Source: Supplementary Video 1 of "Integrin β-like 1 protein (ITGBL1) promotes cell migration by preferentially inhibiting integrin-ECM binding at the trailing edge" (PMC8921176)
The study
The authors lower ITGBL1 with siRNA or raise it with plasmid DNA in cultured human chondrocytes and mouse ATDC5 cells, and examine how the cells migrate. ITGBL1 is a secreted protein that earlier work linked to integrin, the receptor that attaches cells to the extracellular matrix.

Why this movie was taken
It belongs to a set of three (control, ITGBL1 siRNA, ITGBL1 cDNA) made to compare cell edges during migration. By file order this is the control; the file has no label, and one citation in the text does not fit the list of videos, so the treatment is not certain. Human chondrocytes on fibronectin-coated coverslips were transfected with membrane-GFP (green, labels the cell membrane) and filmed by confocal microscopy, one field, about 10 min between frames for 7 h (43 frames). No clock or scale bar is printed.

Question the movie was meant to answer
How do the shape, position and membrane at the front and rear of a chondrocyte change over 7 h?

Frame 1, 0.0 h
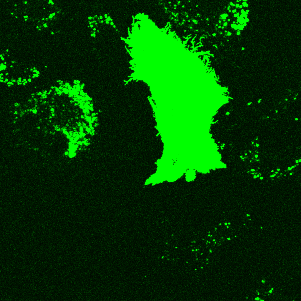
A chondrocyte crawling on fibronectin grips the matrix through integrins, which couple it to the actin cytoskeleton. In the usual scheme, actin polymerization pushes membrane outward at the front, new adhesions hold it there, and myosin contraction and adhesion release bring up the rear. ITGBL1 is secreted and has been linked to integrin, so changing its level could alter how firmly edges hold or let go. Membrane-GFP makes those edges visible, and this movie, listed as the control of the set, should show how they behave when ITGBL1 has not been deliberately changed.

One strongly expressing chondrocyte is already spread and elongated. Its two ends differ: the end facing open substrate is broad and mostly smooth-edged, drawn into pointed corners that are probably anchored by adhesions, with a small rounded lobe between them that could be a bleb or a young protrusion. The opposite end and its flanks bristle with fine, sometimes branched membrane threads, which suggest retraction fibres left where the edge has pulled back, although filopodia would look similar in a single frame. I would guess the broad end is the front, but only movement can settle that. The neighbours show mainly puncta, probably reporter in vesicles of weakly expressing cells, or autofluorescence. The signal is saturated, so ruffles and organelles inside the main cell cannot be read.

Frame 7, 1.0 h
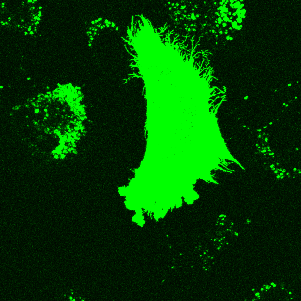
The chondrocyte is polarized and crawling: its broad end moves onto open fibronectin by about a quarter of the cell's starting length, confirming it as the front. The advance is uneven. One corner grows from a point into a wide, lobed sheet within half an hour and keeps extending, probably by actin-driven lamellipodial protrusion on new adhesions. The other corner extends less and becomes a tapered spike with fine threads beside it and a smoothly concave flank, as expected where membrane under tension hangs from a few firm adhesions. The small lobe seen at the start soon loses its separate outline, so its nature stays open.

At the rear, the body narrows while many thread tips hold their places, and a side projection withdraws to leave a new tuft. This favours retraction fibres over filopodia: contraction pulls the edge in faster than its adhesions let go. The rear tip has barely moved, so the cell is stretching as its front outpaces its tail.

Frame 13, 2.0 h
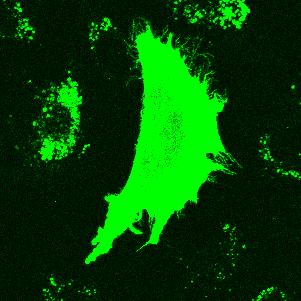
The chondrocyte now concentrates its advance in two arms instead of a broad front. The wide sheet at the leading corner narrows into a long arm that extends steadily, ending well beyond the old front edge. From about 1.5 h a shorter arm grows beside it, tipped by a fine spike. The edge between them does not hold: it breaks into fingers and pulls back by roughly 6% of the cell's starting length, leaving threads out to about its former line, so the cleft deepens by local retraction as well as by growth of the arms. At 2.0 h a small flap of membrane appears within it, attached to the long arm. Probably actin assembly and new adhesions have become focused at the arm tips while tension draws back the poorly held edge between them; patchy matrix contact could also contribute.

The other front corner stops leading: its outer points nearly hold while the membrane behind them splits into threads and gaps, so it is becoming a retraction site.

The rear body has begun to follow, pulling in slightly from its tuft of threads. It moves less than the leading arm, so the cell is still stretching. The centre dims after 1.5 h, but the rear threads fade with it, so a focus shift explains this better than a thinner cell.

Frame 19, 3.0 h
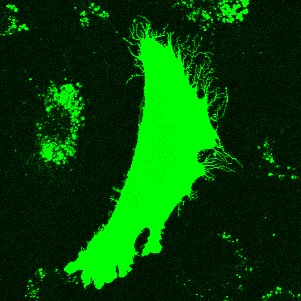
The chondrocyte turns its leading arm back into a broad front, so the narrow arm was a passing stage. It first pushes out a thin tip; from about 2.3 h a lobe grows from the arm's inner flank, and by 3.0 h the two have merged into a wide, multi-lobed sheet. Probably branched actin assembly spread sideways from the arm, with new fibronectin adhesions holding each lobe.

The shorter arm falters: its spike shortens and its tip frays into threads, then a blunt sheet regrows there by 3.0 h. A front edge can thus switch from withdrawal to protrusion within 10–20 min. The two arms now nearly enclose the cleft.

Behind the front, both flanks draw inward. The old corner and the rear flank leave longer, branched fibres whose outer ends largely hold, strengthening the retraction-fibre reading. The rear tip follows only slightly, so the cell keeps elongating. The central dimming came and went, making a focus or intensity shift likelier than thinning.

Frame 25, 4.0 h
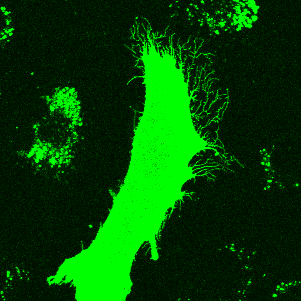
The chondrocyte's rear now clearly joins the crawl. Its tip pulls in by about 5% of the cell's starting length, most visibly between 3.5 and 4.0 h, and the rear flank beside the fibre network moves inward while the outer fibre ends stay put. Contraction is probably drawing the body off anchored membrane faster than the old adhesions release. The former front corner also shrinks back, its gaps widening between fibres still fixed at their tips.

Ahead, the broad front keeps advancing, so its lobed sheet was a lasting protrusion. It reaches the edge of the field at about 3.3 h, so whether the cell is still stretching can no longer be judged. A side lobe spreads outward from it, smooth at 3.8 h but frayed at 4.0 h, perhaps beginning to withdraw.

The short arm's regrown sheet does not last, yet the site stays active: it frays within 10 min, the cleft reopens into a smooth concave edge, a rounded knob swells there at 3.7 h, and by 4.0 h this has thinned to a blunt stalk. Protrusion probably keeps restarting there without lasting adhesions, or short of actin supply, while the main front advances.

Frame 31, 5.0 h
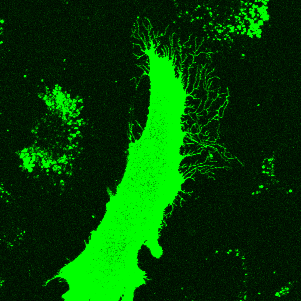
The chondrocyte's rear half is now being squeezed narrower more than dragged forward. The former front corner collapses into the flank, mostly between 4.2 and 4.5 h, leaving a fan of branched fibres whose outer tips hold their places. The opposite flank caves in too, exposing new threads and, by 4.8 h, a step where one patch of edge lags. Around the old corner the body loses about a quarter to a third of its width, while the rear tip creeps on by only about 4% of the cell's starting length. Probably myosin contraction pulls in the sides between adhesions, while attachments at the tip release slowly.

Near the front, the frayed side lobe fills out again at 4.2 h, then narrows within 10 min to a spike whose tip at first stays in place, and by 4.7–4.8 h only a shorter, thread-tipped point remains: the membrane drains back while its outermost attachment holds longest. From about 4.7 h a new lobe pushes from the front's other flank, just ahead of the cleft. The stalk beside the cleft alternates between pointed and blunt, then ends as a thicker, rounded knob, perhaps a bleb or a restarted protrusion.

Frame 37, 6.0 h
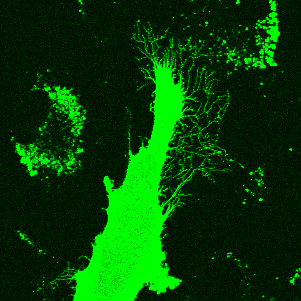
The chondrocyte shifts its visible protrusion to the cleft side while the opposite front flank pulls in, leaving a spray of fibres; the hidden front may be turning. The knob widens and changes shape, then by 5.7 h meets the lobe ahead of it, enclosing a gap that is filled by 5.8 h. It was therefore a restarted protrusion rather than a simple bleb. The closure could be membrane fusion, overlap or spreading underneath, which the saturated membrane-GFP cannot distinguish. By 6.0 h a ragged lobe spreads outward there, probably driven by actin.

Ragged lobes also appear along the same flank behind the knob at 5.7 h, but most are gone within 10 min; the last, at the fibre-bearing corner, collapses by 6.0 h into thick, bundled fibres. Opposite it, a stub grows into a blunt finger.

Behind, the body narrows to a neck about half its former width, and the rear tip keeps creeping forward, by about 5% of the cell's starting length, while fibre ends largely hold. Contraction is probably gaining on the rear adhesions. The weakly labelled neighbour beyond the fibre-rich flank also moves: its puncta come closer to the outer fibres.

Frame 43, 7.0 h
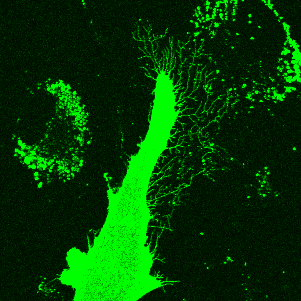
The chondrocyte is still hauling its body off anchored membrane, while its side protrusions mostly fail to last. The ragged lobe on the cleft side collapses within 10 min into a tapered, thread-tipped corner that then holds, probably on a few firm adhesions. On the opposite flank another ragged lobe comes and goes between 6.2 and 6.3 h, and the finger thins to a thread, refills as a blunt sheet by 6.7 h and is a thread again by 7.0 h, its tip nearly fixed. Actin probably pushes membrane out repeatedly along a surviving tether. The fibre-bearing front corner makes a small stub at 6.5 h that shrinks back, then a large, smooth, two-lobed protrusion within the last 10 min, so a collapsed edge can restart; it could be a bleb or a lamellipod.

Contraction narrows the mid-body by about a quarter, mainly from the fibre-rich flank, and the rear tip creeps forward at its earlier pace. Outer fibre ends largely hold, though the longest thread at the old corner fades to separate dots and may be breaking.

The neighbour advances too, and by 7.0 h its puncta lie at and among the outer fibres, so it is entering or passing over the trail.

Over 7 h this cell's visible protrusions kept switching sites, while its rear crept forward, probably held by persistent attachments. From this one cell, ITGBL1's role cannot be judged.

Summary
A chondrocyte crawls by pushing its membrane forward, gripping fibronectin and pulling its body off older attachments. Here membrane-GFP shows two ends that are poorly coordinated. From 0 to 2 h the front advances by more than half the cell's starting length, first as a sheet and then as an arm, while the edge between its two arms pulls back. By 3 h the arm has widened into a lobed front, and the cell's spread area is nearly half larger than at the start; the front reaches the field edge at about 3.3 h. Secondary lobes then grow, fray, collapse and often restart within tens of minutes, probably as actin assembly and adhesion shift between sites.

The rear lags but does not stop: its tip creeps forward by about 3–5% of the starting length each hour, roughly 30% over 7 h. Meanwhile the flanks cave in and the rear body becomes a narrow neck, leaving branched retraction fibres anchored where the membrane once lay. Myosin contraction against slowly releasing adhesions is the likely cause, but neither was labelled.

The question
The movie answers this partly. The front changes from a broad edge (0.0 h) to two arms (2.0 h), then a broad sheet (by 3.0 h, still present at 4.0 h), with later side protrusions that mostly fail (5.0–7.0 h). The rear moves forward slowly and fairly steadily while the body narrows and draws away from fibres whose outer ends largely hold (2.0, 4.0, 5.0 and 7.0 h).

The rear is documented throughout, but the leading edge only until about 3.3 h. Saturation hides membrane inside the cell outline, and without a scale there is no absolute speed. The movie is listed as the control. In the companion movies the main cell given ITGBL1 siRNA also leaves a wide fibre trail, and the main cell given ITGBL1 cDNA also makes changing lobes and arms; with one main cell each, no ITGBL1 effect can be judged.

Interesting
Some retraction fibres carry bright beads, at least one from about 4.5 h, without a clear increase later. They could be migrasomes, vesicles that in other cells grow at the tips or intersections of retraction fibres and, in rat kidney cells, form far more on fibronectin than on laminin or collagen (PMC5674152). Tension can also make membrane tubes swell locally (PMC9950420), and fragmenting fibres or, late in the movie, a neighbour's puncta would look similar. The identity is a guess. Tetraspanin-4 labelling, unsaturated imaging and electron microscopy would help.

Fibre formation is strongly one-sided: one flank leaves a dense network, the other few threads. Adhesions may release unevenly as the cell bends its path, or the fibronectin may vary. I am confident of the asymmetry in this cell, not its cause. Paxillin or integrin imaging with labelled fibronectin, over many cells, could test it.

From 5 to 7 h the puncta of a neighbouring cell advance by about a third of the main cell's starting length and come to lie among the outer fibres. The approach is clear. Whether the neighbour follows the trail, takes up membrane or merely passes over it is unknown, and its puncta were already near the main cell's rear at the start. Labelling the two cells differently and filming longer would show contact or transfer.

